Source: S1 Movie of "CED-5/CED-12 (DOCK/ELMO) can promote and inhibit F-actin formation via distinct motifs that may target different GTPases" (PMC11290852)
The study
The authors study C. elegans embryos to ask whether CED-5/CED-12 (DOCK/ELMO), a two-part activator of the GTPase CED-10/Rac1 known from the engulfment of dying cells, also acts in epidermal cell migration. They use live imaging, mutants and CRISPR changes to chosen residues.

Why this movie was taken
It compares ventral enclosure, when sheets of epidermal cells migrate from both sides towards the ventral midline to cover the embryo. Three live embryos are side by side: left, control; centre, ced-12(n3261) null (the caption prints n3161); right, ced-12(pj74), in which one arginine (R537A) in a candidate GAP (GTPase-inactivating) region is changed to alanine. All express LifeAct::mCherry from the lin-26 promoter, which labels F-actin in the epidermis only. Colour is ImageJ Fire, a single-channel intensity scale from dark purple (low) to yellow-white (high). Embryos are ventral up (facing the viewer), anterior left. Exposures and timing are matched; one image per minute for about 15 min (14 frames in the file, no printed clock). Spinning disk confocal, 23°C. Scale bar 10 µm.

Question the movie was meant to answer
How do epidermal F-actin signal, cell-edge behaviour and sheet movement compare among the three genotypes during ventral enclosure?

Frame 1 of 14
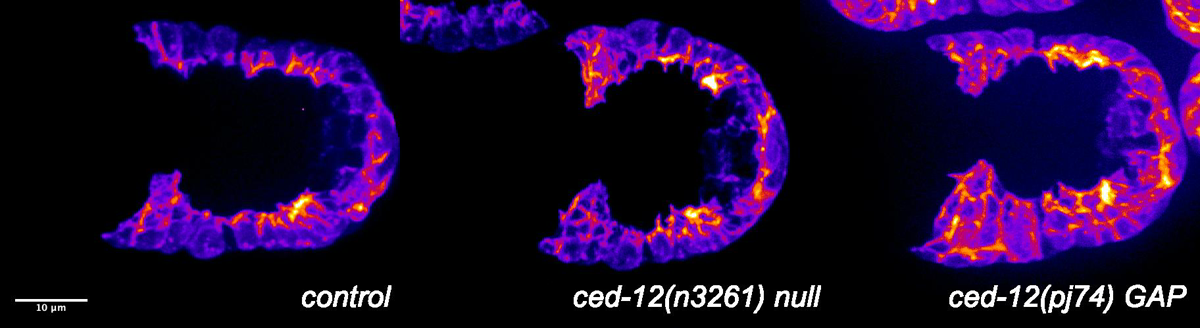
Ventral enclosure has begun but is far from finished in all three embryos: the epidermis still forms a C around an open ventral surface, closed only at the posterior. The dark interior is not empty. It holds neuroblasts and other internal cells that lack the epidermal LifeAct reporter and serve as the substrate for migration.

In wild type, anterior leading cells extend actin-rich protrusions and meet at the midline first, then the more posterior pocket cells draw together. CED-10/Rac1 drives this by activating WAVE and Arp2/3, which build branched actin. CED-5/CED-12 is known as a Rac activator, so the null tests loss of the whole complex, while R537A tests whether CED-12 also helps switch a GTPase off. If the target were Rac, losing that brake could leave too much F-actin.

Here the anterior cells of each embryo already point inward from both sides, with F-actin concentrated at ventral edges and cell borders. LifeAct signal is lowest in the control, stronger in patches in the null, and strongest and most widespread in pj74, whose neighbouring embryos are bright too. With matched exposures, this suggests more F-actin, though reporter level could contribute. The null's anterior flanks are somewhat closer together than the control's, perhaps a small staging difference; migration cannot be judged yet.

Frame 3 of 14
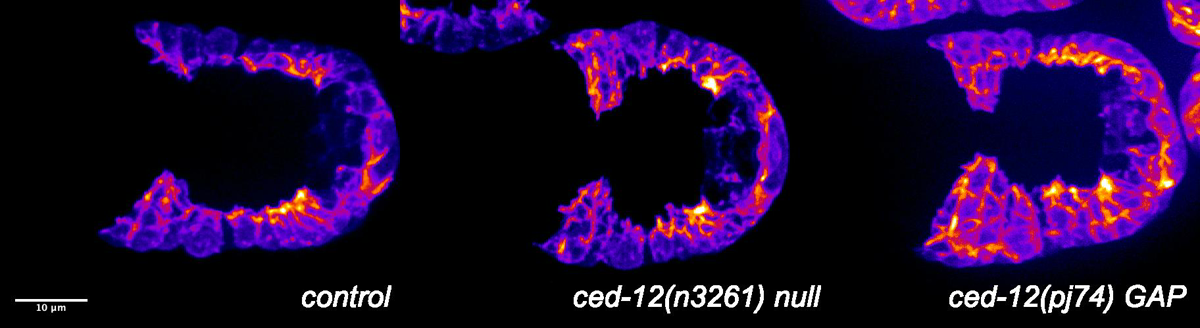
The anterior leading cells are now moving the sheet toward the midline in both mutants, while the control's cells mostly remodel their edges. Over about two minutes, one anterior flank in pj74 advances roughly 2 µm, its narrow tip broadening into a blunt front, and the opposite flank gains about 1 µm. In the null, one flank advances by about 1.5 µm and the other by less than half a micrometre. The control's tips change shape without net progress.

Broadening in pj74 fits branched actin pushing the membrane outward. Advance in the null shows that CED-12 is not essential for this step; other Rac activators probably supply it. Faster movement in both mutants would fit a normal CED-12 restraint, but staging could explain it too, over so short an interval. The earlier staging remark was incomplete: pj74 started with the narrowest anterior gap.

Pocket edges rearrange their F-actin with at most slight inward movement in the mutants, and signal remains most widespread in pj74.

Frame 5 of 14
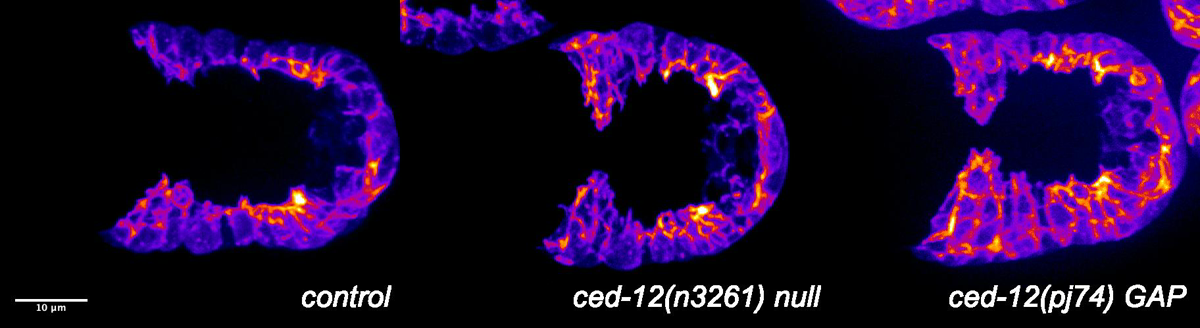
The anterior leading cells keep drawing both mutant sheets toward the midline, while control cells gain no net ground. In roughly two minutes the anterior gap narrows by about 2.5 µm in each mutant, to about 5–6 µm in the null and 3 µm in pj74, while the control's stays near 13 µm. Both mutant flanks contribute, one advancing about twice as far as the other.

The two mutants advance at similar rates although LifeAct is much more widespread in pj74, so speed does not simply follow total F-actin. Actin organization at the leading edge probably matters more, though one embryo per genotype cannot exclude staging.

The blunt pj74 front was temporary: it has tapered again while advancing, weakening my case for sustained broad protrusion. The null's tip also narrows and keeps a concentration of F-actin.

The control is not idle. One anterior flank has assembled a closed F-actin ring almost 3 µm across, just behind its edge, and pj74 shows a slightly smaller one near its posterior. Such rings fit actin around a newly internalised body, perhaps a macropinosome or an engulfed corpse, though no membrane is marked. Pocket cells keep strong edge F-actin but remain far from closure.

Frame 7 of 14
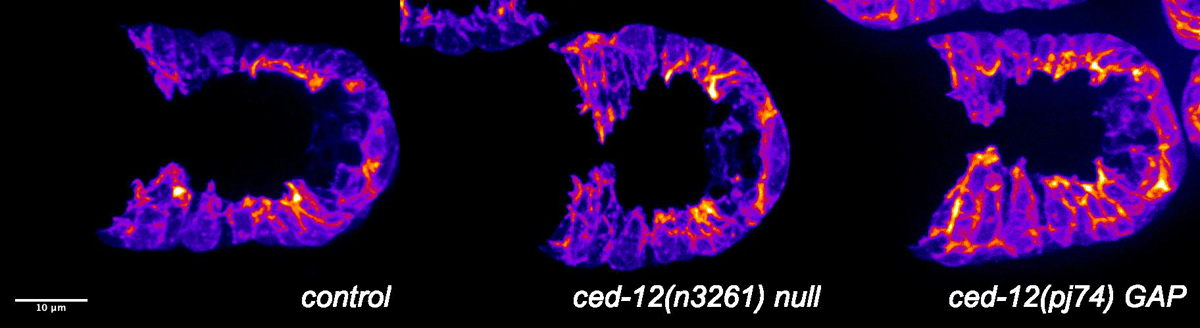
The control sheet now makes the largest advance while the mutants slow near the midline, reversing the earlier pattern. Both control anterior flanks move steadily, a little over 2 µm on one side and 1.5 on the other, cutting their gap from roughly 12–13 to 9 µm. The next posterior cell on one flank extends a protrusion.

The control's F-actin ring collapses on that same flank, first to an arc and then to a bright compact focus where the ring had been. The focus therefore looks like actin condensing around an internalised body rather than the motor for the edge's advance. The posterior pj74 ring does the same a minute earlier and has already shrunk, so this behaviour is not peculiar to one genotype.

In the null, the cells closed about 3 µm in the first minute, then stalled roughly 3 µm apart as one pointed tip became blunt. In pj74 the leading tips gain little and one broadens, although the adjacent posterior cell advances about 2 µm and F-actin stays widespread.

My suggestion that losing CED-12 speeds migration now looks weak: staging probably explains much of the mutants' early lead. Poorly organized or slowly turning-over actin could cause the stall, but a pause before contact is also possible. The pockets remain open.

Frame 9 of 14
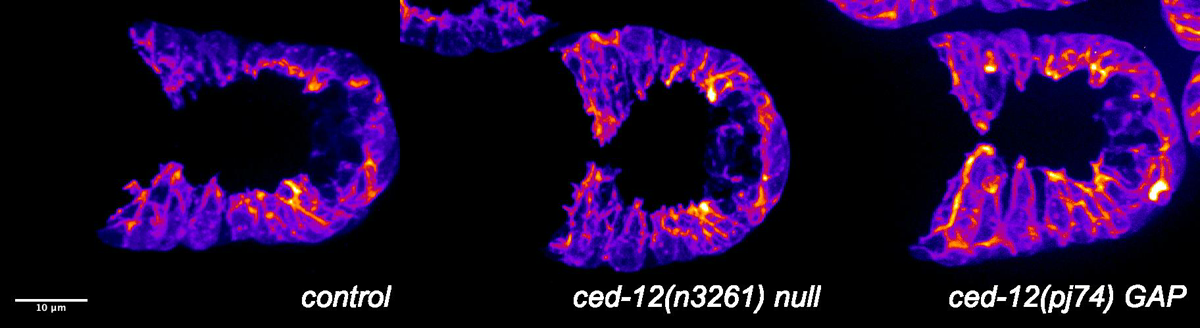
The pj74 anterior cells resume closing after their pause, the null's remain stalled, and the control sheet advances from one side only. In pj74 the gap falls from about 2.5 to little over 1 µm, mostly in the second minute, as one broad tip tapers to a point carrying concentrated F-actin. No contact is visible. The earlier slowdown was therefore temporary there, and widespread F-actin does not block advance. The null's tips stay roughly 2.5–3 µm apart while changing shape, so their edge actin still remodels without net progress.

In the control, one flank gains just over 1 µm, leaving a gap near 7.5 µm. The opposite flank holds still as the focus left by its collapsed ring largely disperses, so the compact stage lasts only a minute or two here. The flank that moved had no such focus, further separating these structures from advance. The neighbouring cell's protrusion persists and widens at its base, probably as its actin network is reinforced.

In pj74 an F-actin arc well behind one anterior edge contracts to a compact focus, repeating the sequence, while a ring of about 3 µm sits behind the opposite edge. A separate accumulation in the posterior of pj74 roughly doubles in bright area, so actin is being gathered or assembled there. The pockets remain open but are slowly narrowing.

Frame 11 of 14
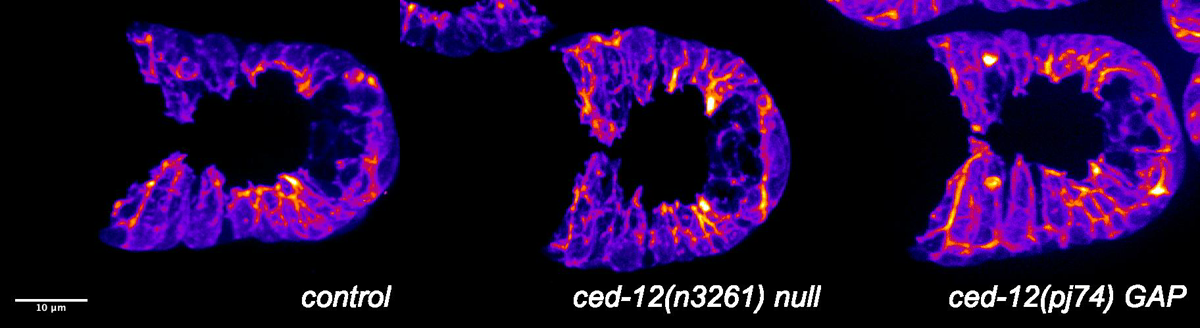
The control sheet is now the fastest of the three, its anterior cells moving from both sides: one flank gains about 2 µm and the other more than 1, cutting the gap from 7.5 to roughly 4 µm. The faster flank spreads into a broad front with small spikes despite low LifeAct signal, probably a thin branched-actin protrusion. Effective advance therefore does not require strong edge F-actin, and its timing further supports staging as the source of the mutants' early lead.

The null's stall proves temporary: its cells reshape and close to about 1 µm over the two minutes, with one flank doing most of the work in the first. In pj74 one flank creeps forward while the other tip gains little, leaving under 1 µm and F-actin concentrated at both tips; stable junctions cannot be confirmed.

The pj74 epidermis still has the highest average signal, but its bright F-actin has fallen close to the null's. Neighbouring embryos in its field dim too, so bleaching or focus may contribute. Its posterior accumulation shrinks within a minute, and the focus behind one anterior edge brightens and persists, while the ring behind the other begins to fill in. The control forms a second ring, about 2.6 µm across, behind its faster flank. All pockets remain open.

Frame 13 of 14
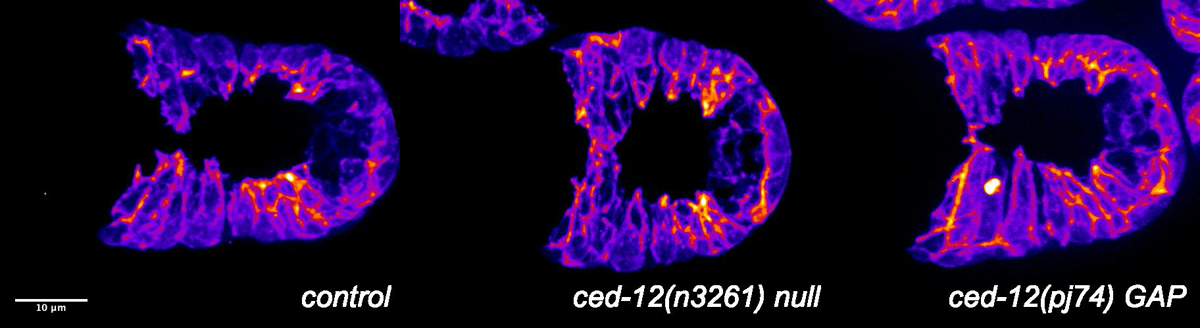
The anterior leading cells of both mutants now make their first visible midline contact, both within the first minute. The null's contact begins less than 1 µm wide and a minute later is an F-actin-rich bridge at least 2 µm across. That fits filopodial priming, in which thin actin protrusions carrying preloaded junction proteins let cadherin–catenin contacts form quickly at the midline (PMC13072950), though junctions are not labelled. In pj74 only a thin neck, under 1 µm wide, joins the two tips at both times, so contact is not yet spreading comparably; one embryo cannot show whether this is a defect.

The control gap falls from about 4 to 2 µm in the first minute, then stays near 2 as its fronts sprout spikes. All three embryos have now slowed at roughly 2–3 µm, so the null's earlier stall was probably a normal pre-contact search.

The control's second F-actin ring brightens on one side and collapses to a bar, the same sequence as its first, perhaps a macropinosome or a phagosome. In pj74 one bright focus vanishes within a minute while the former ring behind the opposite edge becomes a saturated focus, so slow turnover is local at most. The pockets are narrower but remain open.

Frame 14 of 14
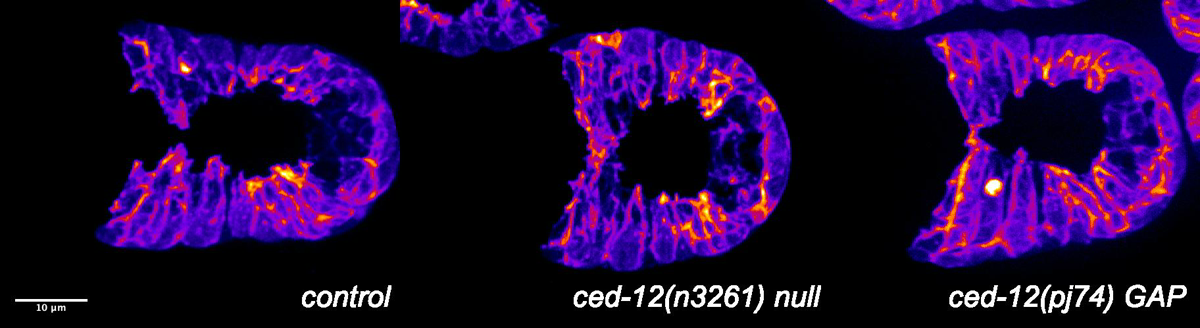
The null and pj74 anterior cells hold their midline contacts, while the control's cells still search for theirs. In pj74 the thin neck thickens from under 1 µm to a little over 1 µm, so its contact is probably being reinforced too. This weakens my hint of a spreading defect. The null's F-actin bridge persists.

The control gap remains near 2 µm: one front gains almost 1 µm as its spikes merge into a peak, while the opposite front loses its spikes, narrows and slips back about half a micrometre. Such exchange fits dynamic protrusions without contact to stabilise them.

The control's F-actin bar compacts and brightens beside a faint ring, consistent with actin on a vesicle, though no membrane is marked. The rounded pj74 focus persists.

By the end, neither mutation has blocked anterior migration, and the pockets, though clearly narrower than at the start, remain open in all three. The control still has the least F-actin signal. The excess in pj74 over the null has largely gone, since pj74 has dimmed along with the embryos beside it. Lower signal in the control fits a CED-12 role in limiting F-actin, but an extra effect of R537A beyond loss of CED-12 is not secure here, and staging, bleaching and reporter level remain uncontrolled.

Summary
During ventral enclosure, epidermal cells crawl over neuroblasts, which this reporter leaves dark, and seal at the ventral midline. Rac-driven branched actin is known to push leading edges outward, and cadherin junctions then join the sheets.

At 0 min all three epidermises were open, with anterior gaps of roughly 13 µm in the control, 10 in the null and 9 in pj74. Mutant anterior cells advanced first (0–4 min) while control cells mostly remodelled their edges. The control sped up from about 4 min as pj74, then the null, slowed, and moved strongly at 8–11 min.

Each sheet paused or slowed when its gap was about 2–3 µm. Both mutants made visible contact by about 11 min. The null's contact widened quickly, while pj74's began as a thin neck and had thickened by 13 min. The control was still about 2 µm apart, its spikes extending and retracting. Pockets kept strong edge F-actin and narrowed by roughly 6–7 µm across, but stayed open.

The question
The movie answers this partly. At the start LifeAct is most widespread in pj74, intermediate in the null and lowest in the control: strong signal covers about 17, 12 and 8% of the epidermis. By 13 min this is about 10, 10 and 6%. A higher signal than control thus persists in both mutants, consistent with CED-12 limiting F-actin, but the extra signal in pj74 does not last. Embryos beside pj74 also dim, so bleaching may contribute, and reporter level is uncontrolled.

Edges are dynamic in all three; protrusion number and turnover were not measured. In rga-8 and wsp-1 mutants, raised epidermal F-actin likewise left protrusion rates without significant change (PMC7710025).

Neither mutation blocks anterior migration here. Gaps closed at similar average rates, roughly 0.8–0.9 µm/min, and the mutants' earlier contact (frame 12) partly reflects narrower starting gaps. One embryo per genotype cannot reveal modest or partly penetrant defects: another movie of this study shows one null embryo making contact and one that does not. Pocket closure was not reached.

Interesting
1. Opposing cells hesitate 2–3 µm apart, at different times in different embryos. This may be a filopodial search for the partner cell. Confidence is moderate. Faster imaging with a membrane marker and HMR-1/cadherin::GFP, in many embryos, would test it.

2. F-actin rings or arcs, 2–3 µm across when closed, form behind epidermal edges and collapse to bright foci. The control does this twice (frames 5–8 and 10–14) and pj74 at least three times (frames 4–7, 5–11 and 6–14). A null embryo in the study's other movie also forms a ring, so CED-12 is probably not essential. Most compact foci last 1–3 min; one in pj74 persists to the end, about 3 min, and could not be followed further. These could be macropinosomes or phagosomes: ventral epidermal cells are known to engulf corpses C1–C3, which die at about 330 min (PMC8769646), close to when wild-type leading cells meet (about 320 min; PMC3410845). Confidence in the sequence is high, in its identity low, and in any genotype effect very low. Membrane, phosphoinositide and corpse markers would test it.

3. A long F-actin bundle runs along the anterior margin of one pj74 flank (clear from frame 8), while the control shows shorter segments. A null embryo in the other movie has equally long bundles, so this is not particular to R537A. It may bear tension or mark excess linear actin. Confidence in the structure is moderate, but in a genotype effect low. NMY-2::GFP imaging and laser cutting in stage-matched embryos would test it.

